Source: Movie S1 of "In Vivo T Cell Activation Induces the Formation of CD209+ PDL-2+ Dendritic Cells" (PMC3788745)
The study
The authors activate T cells in living mice, mainly by footpad injection of an anti-CD3 antibody, and ask what this does to monocytes and dendritic cells (DC) in the draining lymph nodes. They use the surface lectin CD209 as a marker to separate monocyte-derived DC (CD209+) from conventional DC (CD209-), and compare the two populations.

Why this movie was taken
It is part of the basic description of the sorted cells. Lymph node cells were taken 18 hours after anti-CD3 injection, sorted by flow cytometry, plated in medium on coverslip-bottom chamber slides and imaged immediately. This file shows the CD209+ fraction; a companion movie shows the CD209- fraction. Imaging is transmitted light (differential interference contrast), in grey, with no fluorescent marker shown. Single panel; the coloured strips at the side edges are not explained. One frame every 10 s for 20 min, 120 frames, played at 100X actual speed. No clock is printed. Scale bar 20 µm.

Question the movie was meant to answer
What shape do freshly sorted CD209+ cells have, and how do they behave over 20 minutes?

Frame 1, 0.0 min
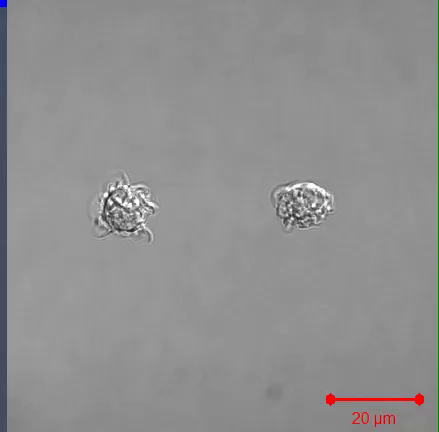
These are two CD209+ cells, taken by the authors as monocyte-derived dendritic cells, from a lymph node whose T cells were activated 18 hours earlier. In other work, monocytes maturing into dendritic cells build thin membrane sheets (veils) and processes by branched actin assembly under Rac and Arp2/3, while myosin and membrane tension help pull them back. This enlarged, moving surface takes up fluid and antigen and touches many T cells. Sorting has removed T cells, stroma and any chemokine gradient, so the movie asks what shape and motility the cells maintain by themselves on a coverslip.

Both cells already carry surface projections just after plating. One has a rounded, granular body about 10 µm across, with curved folds and pointed processes emerging around most of its edge, widening it to roughly 14 µm. The folds look like thin sheets seen partly edge-on. Its neighbour, about 40 µm away, is more compact, with a faint veil along one side and short, blunt projections elsewhere. Neither is flattened onto the glass, so adhesion is probably still weak. The granular texture probably comes from vesicles and surface ruffles, which DIC cannot separate. One frame cannot show whether the projections are moving; cycles of extension and withdrawal would indicate active actin turnover.

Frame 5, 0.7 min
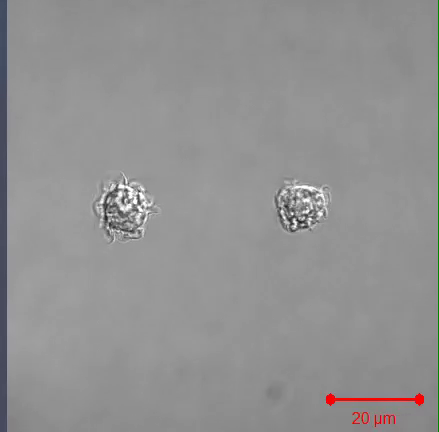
The cells are remodelling their surface continuously without travelling, which answers the question left by the first frame: the projections are live structures. On the more ruffled cell, the hooked process at the lower edge curls into a loop within about 20 s and then folds back against the body. Another fold beside the upper spike also curls up and flattens, while a new pointed process extends toward the neighbour. The upper spike stays in place as the structures around it change, and so do the granules of the body, so rolling of a loosely attached cell cannot explain this.

The neighbour takes up its side veil and blunt lower projection, its outline narrowing from about 14 to 12 µm, then puts out small processes on top and a thin looped fold on the far side. Its body also turns slightly, by roughly 10°, so a little rolling contributes here.

Turnover in tens of seconds fits fast branched-actin assembly and disassembly. Curling folds could close into macropinosomes, but no vesicle is seen entering either cell.

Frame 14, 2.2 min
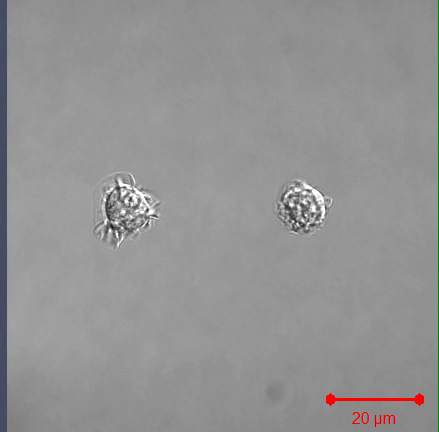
The more ruffled cell is now building broad membrane sheets as well as short folds, while its body stays in place. From about 1.0 min, a thin, smooth-edged veil grows over its top and spreads down the side away from the neighbour, reaching about 3 µm beyond the granular body. The earlier upper spike seems to persist as a rib within it, perhaps an actin bundle or a fold. Below, a process extends outward, opens into a looped sheet by 1.3 min, then becomes a fan of ribbed folds. Toward the neighbour, the single process gives way to several short spikes.

A sheet this thin and wide is what Arp2/3-branched actin pushing along a long edge would produce. Protrusion on several sides at once, without one dominant front, probably explains why the cell does not travel.

The neighbour becomes rounder, but its edge stays active. A knob on its top, possibly a small bleb or ruffle, slides along the upper edge away from the ruffled cell and flattens by 2.2 min. On its far side a hooked process about 2 µm long extends between 1.3 and 1.8 min, then curls back into a small loop. At this stage it makes narrow structures rather than broad veils.

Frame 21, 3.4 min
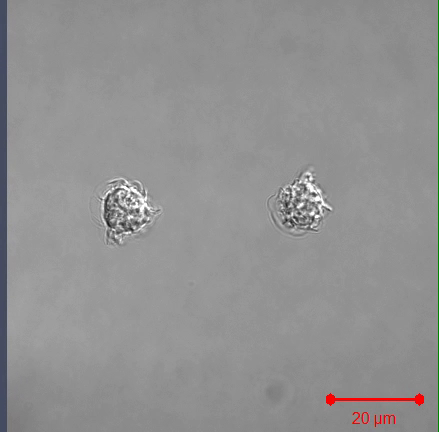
The compact neighbour now builds a broad veil of its own, so its lack of veils at 2.2 min reflected a quiet phase rather than a lasting difference between the two cells. Beginning at about 2.5 min, a thin sheet spreads from its lower side facing the ruffled cell, reaching 2-3 µm beyond the granular body within about 40 s. That pace fits branched-actin protrusion. By 3.4 min the sheet's rim is sharper and curls at its upper end, probably lifting free of the glass.

A knob also rises again on top and travels about 4 µm along the upper edge, away from the ruffled cell, between 2.7 and 3.4 min. The granules of the body turn by only about 15° meanwhile, so the knob moves mostly over the surface, as a travelling ruffle or a circling bleb would. It looks rounded at 3.0 min, then becomes narrow and irregular.

The ruffled cell is reshaping its earlier sheets. Its lower fan becomes a loop, then a compact clump, the top veil breaks into curved folds, and the spikes toward the neighbour give way to one webbed, tapering process. Its side veil persists. Neither body travels appreciably, so membrane activity remains uncoupled from migration.

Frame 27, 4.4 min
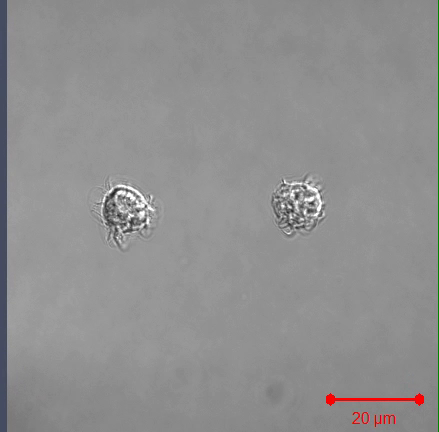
The compact neighbour now takes back the broad veil facing the ruffled cell, completing a cycle of about 1.5 min from first spread to recovery. The sheet's rim thickens and bends inward from 3.5 min, becomes a folded flap against the body by 3.9 min, and has largely merged with it by 4.0 min, leaving short folds on a rounder cell. Folding back rather than simply shrinking suggests that actin growth at the rim slowed while rearward flow and membrane tension continued. Such a fold could trap fluid for macropinocytosis, but no new vesicle can be distinguished. The knob on top thins into a faint, irregular sheet, favouring a ruffle over a bleb.

The ruffled cell replaces its tapering process with short folds, then a low, faint veil by 4.4 min. A smooth veil covers its top again, and thin radial ribs, probably actin bundles or creases, cross its persistent side veil. Both bodies stay in place.

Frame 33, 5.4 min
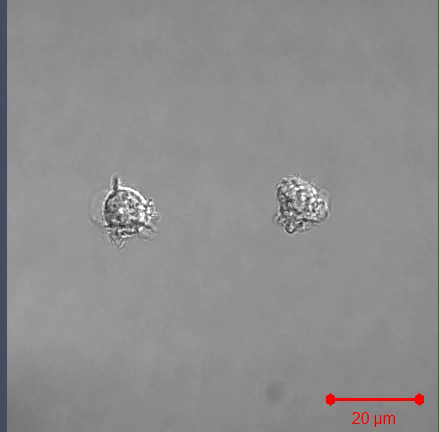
The compact neighbour shifts its protrusion to the side away from the ruffled cell, changing from round to angular without travelling. Its lower flap sharpens into a point by about 4.7 min, then thickens into a blunt, granular clump by 5.4 min that still reaches about as far. From 4.9 min a looped sheet swells from the far side and persists as a folded lobe with a faint veil. The ruffle on top briefly looks like a rounded loop, then disappears. The body granules barely turn over this minute, so actin growth is probably starting at new sites rather than old sheets being carried round.

The ruffled cell loses the smooth veil over its top between 4.7 and 5.0 min, and a narrow process there lengthens into an upright finger about 3 µm tall by 5.4 min. The veil may have folded or rolled around a rib, or an actin bundle may have remained as the sheet withdrew. A loop facing the neighbour opens at about 4.9 min, then breaks into short folds. The side veil persists, with its ribs now less distinct.

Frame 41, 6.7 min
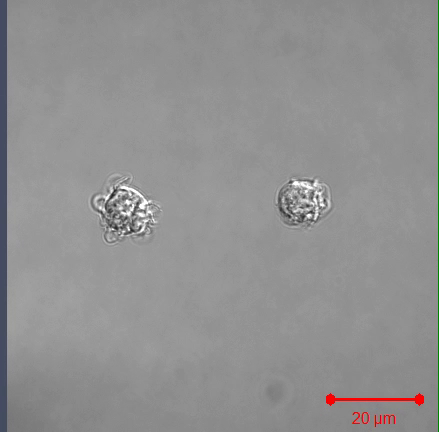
The compact neighbour turns on the glass, the first clear movement of either whole body. Between 5.7 and 6.6 min its granules and its edge rotate together by roughly 50-60°: the far-side lobe swings upward and the lower clump swings away from the ruffled cell. The body also shifts upward by about 2 µm by 6.2 min, at right angles to the line between the cells, and comes back by 6.7 min. Reversal within a minute points to a loosely held cell being tugged or released rather than to crawling. Meanwhile the clump is withdrawn, shortening the cell from about 13 to 11 µm, and by 6.6 min a thin rim surrounds much of its rounder body, widest on the side away from the ruffled cell.

The ruffled cell stays put and reorganises its longest-lived sheet: the side veil, present since about 1-2 min, breaks into narrow, slanting folds by 5.9 min, and by 6.6 min a rounded loop about 3 µm wide stands in its place. Actin support along the veil's edge has probably become uneven, letting it crease and curl. The upright finger lasts until at least 6.2 min, then by 6.6 min leans over within a new curved veil, as if a rib or rolled fold were built into the next sheet. A second loop rounds up below. Both loops could be curled sheets or cup-shaped ruffles; blebs are possible, but nothing is seen closing into a vesicle.

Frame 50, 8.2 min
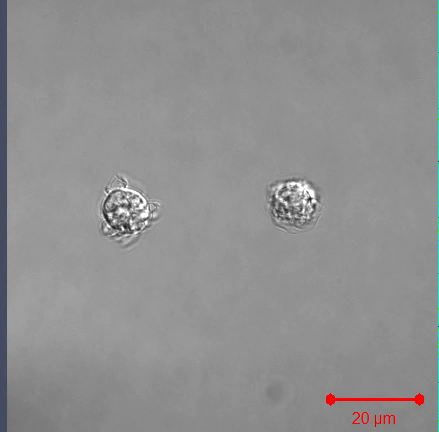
The compact neighbour moves its protrusive activity around its edge again, and its body shifts by about 2 µm toward the ruffled cell, which stays in place. Between 7.6 and 7.9 min the body also turns by about 25°, in the opposite sense to its earlier rotation, so part of the movement is rocking. Its far-side rim tightens into a crescent by 7.1 min and is largely gone by 7.7 min. Meanwhile a lower veil starts as a small lobe and widens into a thin, scalloped skirt by 8.2 min, with blurred tufts above it, probably ruffles at another height. Weak attachment with rolling could explain the shift as well as crawling, since the widest sheet does not face the direction of movement.

The ruffled cell withdraws its side loop by about 7.4 min, leaving a smoother outline there; no internal vesicle is seen replacing it. Its top veil narrows into an upright loop, then collapses by 8.1 min into a spike and becomes a two-pointed fold. A thin spike toward the neighbour, probably an actin bundle or an edge-on sheet, gives way to a small loop, while folds fan out below.

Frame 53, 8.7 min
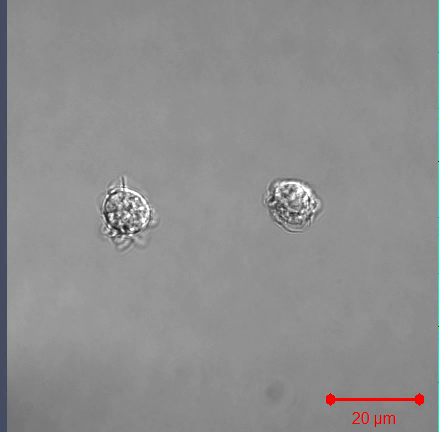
The ruffled cell again turns a sheet into a finger, as it did around 5 min: the two-pointed fold on its top narrows by 8.4 min and becomes a thin upright spike, nearly 3 µm tall, by 8.6 min. Collapse of a whole fold into one line within about 20-30 s suggests that the membrane gathers around a rib or turns edge-on, rather than that a new filopodium grows from the body, although a bundle left behind as the sheet withdraws remains possible. The small loop facing the neighbour shrinks to a faint veil, while the folds below spread into separate petal-like flaps.

The compact neighbour tightens its lower skirt into a smoother, double-edged rim, probably a sheet beginning to fold back. A lobe appears on its far side by 8.4 min and becomes a blunt point by 8.7 min, as a small tuft sharpens on the opposite side. Protrusion at opposing sites gives no clear front, and its earlier shift does not continue appreciably.

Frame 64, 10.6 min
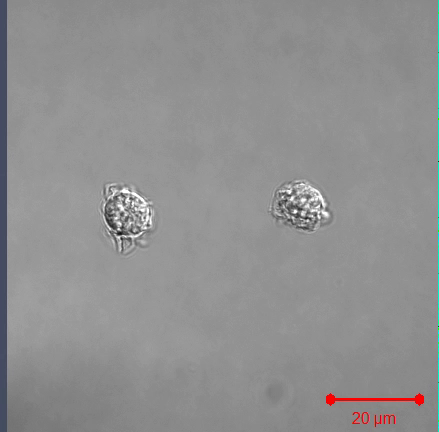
The compact neighbour runs another sheet cycle, now on the side facing the ruffled cell. Its lower skirt is largely gone by 9.7 min and the far-side lobe shrinks to a point, then smooths. Meanwhile a faint veil on the facing side widens and by 10.3 min has a sharp, folded rim, only to be reduced to short folds by 10.6 min. Loss within about 20 s again suggests retraction or folding after slower growth. A bright knob then appears on the far side, perhaps a bleb or compact ruffle.

Its body swings back by about 2 µm within 30 s, by 9.2 min, undoing its earlier shift, and then rocks to and fro by 10-20° at a time until 10.3 min. Reversals this quick favour a loosely held cell being tugged by its own protrusions over directed crawling.

The ruffled cell stays nearly in place. Its upright spike opens into broader folds by 9.1 min, then a rounded loop, supporting a gathered or edge-on sheet over a filopodium. Short spikes toward the neighbour give way to a low folded rim, while the petals below become a ribbed, wedge-shaped flap about 3-4 µm long.

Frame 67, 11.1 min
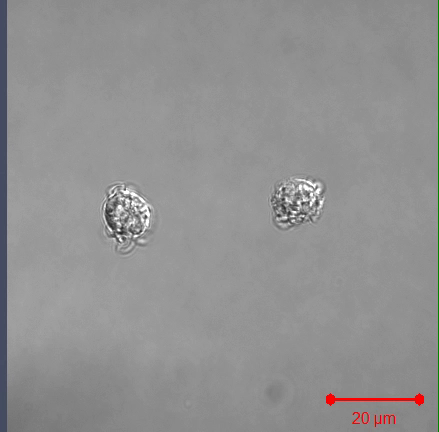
The compact neighbour turns on the glass again, by roughly 45-50°, which shows how loosely it is held. The knob on its far side travels about 6 µm up the edge, fastest between 10.8 and 10.9 min, then stops. On the opposite side, the short process facing the ruffled cell swings downward over the same interval and is a blunt, thin-rimmed lobe by 10.9 min. The granules inside the outline turn in the same sense and by a similar angle, so this is rotation of the whole cell, unlike the knob that slid over its surface around 3 min. Uneven pulling or release of weak contacts is the likely cause. The knob keeps its compact form while it moves, so it persists for about 30 s. A scalloped flap also appears on the far side below the knob.

The ruffled cell stays put and does not turn. It shortens its surface extensions: the ribbed wedge below collapses into a rounded loop with a dense fold at its base, and the upper loop becomes a low, curved cap.

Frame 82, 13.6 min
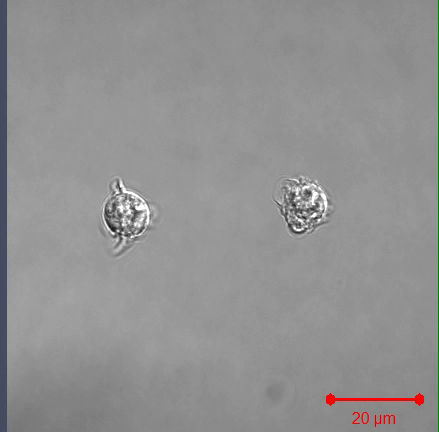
The ruffled cell concentrates its membrane into two processes at opposite poles and its body grows quieter: the outline is rounder and smoother, about 10 µm across, and the granules change by about a third less from frame to frame than in the first 10 min. Its upper cap is almost gone by 11.9 min. A thin spike stands there by 12.4 min, then broadens into a narrow-stalked loop about 3 µm tall, again favouring a folded sheet over a simple filopodium. Below, the clumped loop opens, then narrows by 13.6 min into a slanting process about 4 µm long. Only a faint veil faces the neighbour. Sheets are probably gathering at lasting membrane or actin attachment sites, since both poles have been used repeatedly by a cell that does not turn.

The compact neighbour keeps rocking, by 10-20° in either sense. One such turn carries its knob part of the way back down at about 11.5 min; the knob then flattens by about 12 min. A veil spreads toward the ruffled cell by 12.8 min, folds, then reappears higher up beside a thin spike. A rounded lobe forms below. The body shifts about 1.5 µm away from the veil, again favouring wobble over crawling. A round dark area inside could be a vacuole or a surface hollow.

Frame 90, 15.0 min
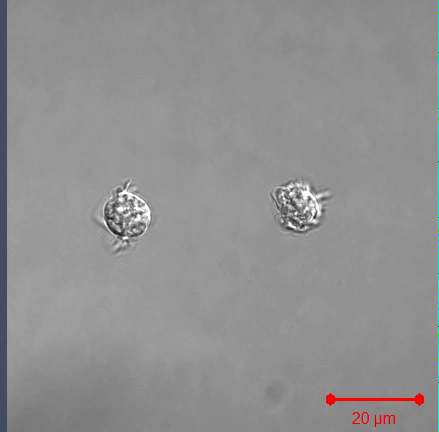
The compact neighbour switches from a broad veil to a narrow process on its opposite side. The veil facing the ruffled cell tightens into a folded rim by 14.1 min as its thin spike and the lower lobe disappear. A process then emerges on the far side at about 14.5 min and reaches 2-3 µm with two prongs by 14.8 min, probably a creased sheet or paired actin ribs. By 15.0 min the facing side carries two curled flaps, and the body has moved back about 1 µm, again more like wobble than crawling. The round dark area inside is lost by 14.1 min, which favours a transient surface hollow over a stable vacuole, although turning or focus could also hide it.

The ruffled cell keeps its two poles active, supporting lasting sites of protrusion. Its upper loop narrows into a slanting spike with small folds, and the lower process splits into ribs from a narrow base. A faint, pointed veil returns on the side away from the neighbour, while the facing veil shrinks to a thin rim.

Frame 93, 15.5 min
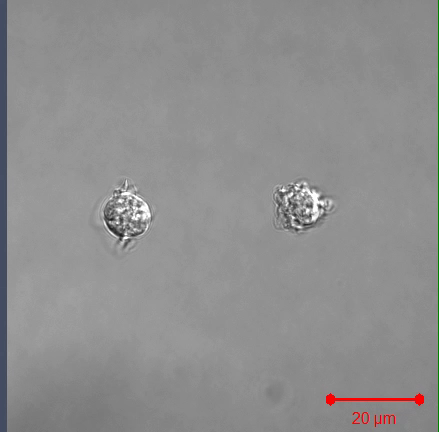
The compact neighbour reworks its far-side process from two prongs into a rounded loop on a narrow neck within about 30 s, still reaching roughly 3 µm. Prongs that open this readily favour a creased sheet, one of the earlier options, over two stiff actin bundles. A bleb could also look round, but the pronged form just before it makes a curling sheet more likely. The loop ends up about 2 µm lower along the edge, while on the side facing the ruffled cell the lower flap also spreads downward into a thin, scalloped veil by 15.3 min. Because opposite sides do not turn in the same sense, local sheet growth explains this better than the whole-body rotation seen around 11 min.

The ruffled cell keeps both poles in use. Its upper spike swings upright within a faint fold, the lower process shortens and its ribs draw together, and the pointed far-side veil broadens into a smooth curve toward the lower pole. Neither cell travels appreciably.

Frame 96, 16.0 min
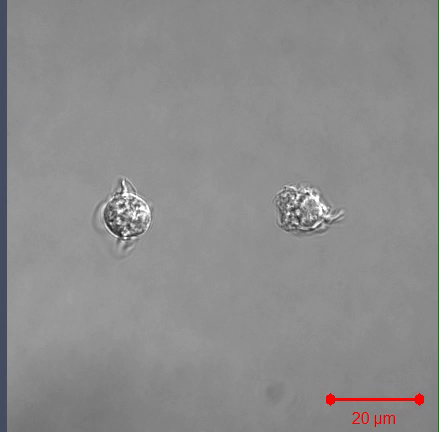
The compact neighbour stretches its far-side loop into a narrow process about 4 µm long, carrying the tip outward by roughly 2 µm in 30 s. The loop slims by 15.6 min, looks like a blurred finger at 15.8 min, and has two prongs again by 16.0 min. This return from prongs through a loop to prongs within about a minute further supports one creased sheet that opens and refolds, although its blur means tilting through focus may add to the apparent change. The process's root also slides about 3 µm down the edge while the scalloped veil facing the ruffled cell draws in. The body granules turn by only a few degrees, so the root moves along the surface. As the process lengthens, the body starts to shift by somewhat under 1 µm toward it and downward, perhaps because the tip grips weakly and pulls. A smoother round area inside, near the process, could be the nucleus, a vacuole or a surface hollow.

The ruffled cell keeps both poles active: small folds around its upper spike merge into a taller, single-stalked process with a thin web toward the neighbour, while the lower ribs spread faintly and the far-side veil persists. It stays in place.

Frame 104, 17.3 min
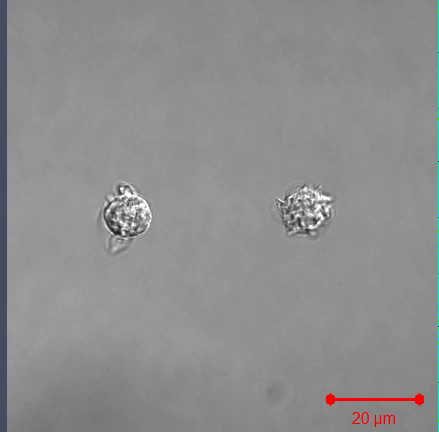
The compact neighbour takes back its longest process and returns to short protrusions around its edge. The far-side prongs thicken and become webbed by 16.5 min, round up into a lobe against the body by 16.8 min, and have largely merged with it by 17.1 min. This smooth widening during recovery again favours one folded sheet over two stiff bundles. The body's centre, which moved toward the process as it extended, holds its new place while the process is taken back; after 16.8 min it is mainly the edge facing the ruffled cell that draws in, by just under 1 µm. A weak grip at the process tip could have pulled the body, though earlier reversals make wobble as likely. A spike facing the ruffled cell slides a few micrometres downward, and the body granules turn the same way by about 15-20°, mostly between 16.6 and 17.1 min, so rotation carries much of that slide. By 17.3 min short points and folds ring the cell. The smooth round area is lost by 16.1 min, so a surface hollow or focus effect is likelier than a stable vacuole.

The ruffled cell keeps both poles: its upper process shortens into a compact loop, while the lower ribs gather into a finger, then open into a leaf-like flap by 17.1-17.3 min. Its far-side veil shrinks.

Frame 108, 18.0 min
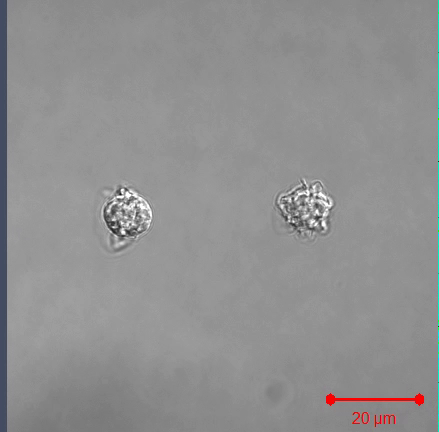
The compact neighbour rebuilds sheets from the short points that ringed it at 17.3 min. The spike facing the ruffled cell lasts until about 17.6 min, while a thin, sharp-rimmed veil spreads from it along the upper edge. By 17.8 min they meet in an angular corner, which becomes a rounded, double-edged fold by 18.0 min. The spike was therefore probably the edge or crease of a sheet, although an actin bundle could have anchored the veil. On top, a pointed process opens into a loop about 2 µm wide within 10 s, the same point-to-loop change seen at its far side earlier. A fainter veil and a short, ribbed fringe also appear below. Protrusion on several sides again leaves the body in place.

The ruffled cell keeps using both poles: its upper loop shrinks into a low clump beside a faint veil, while the lower leaf-like flap widens into a smooth-edged web, probably by actin growth between its ribs or by unfolding.

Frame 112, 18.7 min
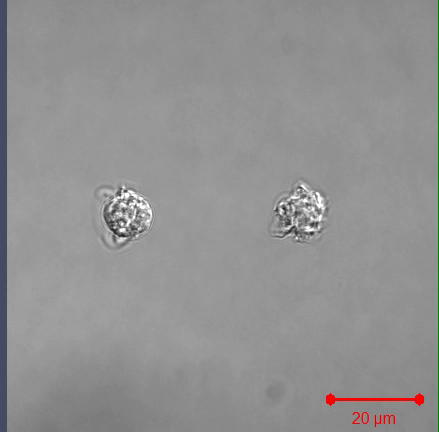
The compact neighbour turns its faint lower veil into a large lobe facing the ruffled cell, showing that a weak sheet can become its main protrusion within about 30 s. The veil gains a curved rim by 18.3 min and is a rounded lobe about 3 µm beyond the granular body by 18.5 min. By 18.7 min its lower edge is sharp and a cleft separates it from a small ruffled tuft below. The cleft is probably where the lobe folds back or where two separately growing sheets meet. Meanwhile the upper double-edged fold merges with the body, the spike on top bends and widens into a triangular flap, and the far side draws in by about 1-1.5 µm behind a faint fringe. Unequal extension and withdrawal could account for this small shift, as could wobble.

The ruffled cell stays put as its faint upper veil opens into a rounded loop and its lower web shortens and narrows. A thin rim persists along the side between them, so sheet growth at one pole accompanies withdrawal at the other.

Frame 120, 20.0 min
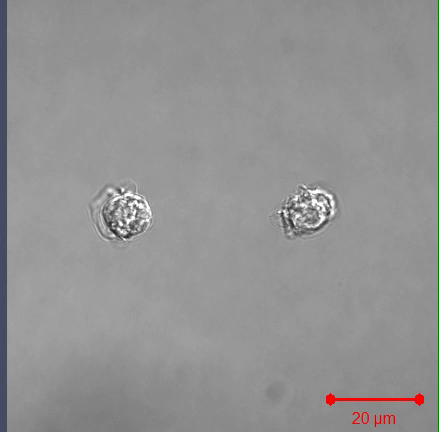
The compact neighbour briefly becomes polarised, extending on its far side and then drawing in the side facing the ruffled cell. Its lower lobe narrows to a slanting spike by 19.2 min as a corner swells on the upper far side. By 19.3 min the spike has become one corner of a webbed, two-cornered flap on the facing side, another spike-to-sheet change, while the far-side swelling grows into a broad, thick-rimmed bulge by 19.5 min. The flap is then gathered in, and by 19.8-20.0 min the body is oval and about 1.5 µm farther from the ruffled cell, trailing only a thin, pointed veil. Because extension now matches the direction of the shift and the opposite side retracts after it, a short bout of crawling is more plausible than before, though wobble remains possible.

The ruffled cell stays put and joins its upper loop to the side rim, making one veil about 3 µm wide by 20.0 min, while its lower web is lost and a thin loop rises on top. This probably reflects sheet growth spreading along the edge between its two poles. Its body surface is now much quieter, with about half the frame-to-frame change of the first 10 min; the neighbour shows no such decline.

Over 20 minutes both cells keep cycling veils and folds, yet remain about 37-41 µm apart: active membrane without sustained migration.

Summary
Two CD209+ cells keep rebuilding their surface for 20 min without migrating. In other work, Rac and WASP-family proteins trigger Arp2/3-branched actin in dendritic cells (PMC9581539), while membrane tension and myosin-driven rearward flow oppose such sheets (PMC6428246); no molecule is labelled here.

The ruffled cell starts with folds and spikes around most of its edge (0.0 min). It holds a side veil from about 1-2 min until about 5.9 min, turns a top sheet into an upright finger (5.4 min), and concentrates its protrusions at two poles (13.6-16.0 min). Its body never turns, and its surface grows quieter after about 10 min. By 20.0 min a broad veil again covers the side away from the neighbour.

The compact neighbour extends and recovers a veil in about 1.5 min (2.5-4.0 min), turns by about 50° twice (5.7-6.6 and 10.6-11.1 min) with smaller rocking between and after, makes a far-side process about 4 µm long (16.0 min), then briefly polarises (19.5-20.0 min).

Both bodies stay compact, probably because attachment is weak and no protrusive front lasts. The cells remain about 37-41 µm apart.

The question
These freshly sorted CD209+ cells have rounded, granular bodies about 10-12 µm across, bearing veils, folds and pointed processes that reach about 3-4 µm. The processes appear, change shape and withdraw within tens of seconds to a few minutes, while the ruffled body stays nearly fixed and its neighbour rocks, turns and shifts by up to about 2 µm. The movie answers clearly for these two cells: 0.0, 5.4, 10.6, 16.0 and 20.0 min show the changing processes on bodies that do not leave their place. It answers only partly for the population, since two cells cannot show how typical this is. The companion movie shows two CD209- cells that also keep veils and spikes moving, so that activity is not special to CD209+ cells. One of them stays within about 1.5 µm, but the other travels about 16 µm, mostly after 10 min; with two cells each, this cannot be called a population difference. Neither movie shows whether the behaviour matches that in the lymph node.

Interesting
1. Sheets and spikes interconvert, as on the ruffled cell's top (8.2-9.1 min) and the neighbour's far side (14.8-16.5 min). Many "dendrites" may be folded veils rather than filopodia. The shape change is fairly certain, its cause less so. Fast three-dimensional imaging of membrane and F-actin, with Arp2/3 or formin inhibition, would test this.

2. The ruffled cell repeatedly protrudes from the same two poles, especially at 12.4-18.7 min, while the rest of its surface quietens. Because its body does not turn, these are fixed sites on the cell, possibly lasting actin or membrane anchors. Confidence is fair for the pattern, low for the cause: this is one cell, and its side veil returns by 20.0 min. Mapping protrusion sites in many cells, with Rac activity and cortical actin reporters, would test it.

3. Neither cell spreads or travels, and the neighbour's rotations show how loosely it is held. Poor grip may keep protrusion from driving travel. Yet one CD209- cell, also plated in medium on a coverslip slide, does travel without any stated added cue, so lack of guidance alone need not prevent it; the CD209+ cells may grip less well or fail to hold one front. Confidence is low. Tracking many cells of both fractions on plain, fibronectin or ICAM-1 coated glass, with contacts imaged by interference reflection, would separate these.

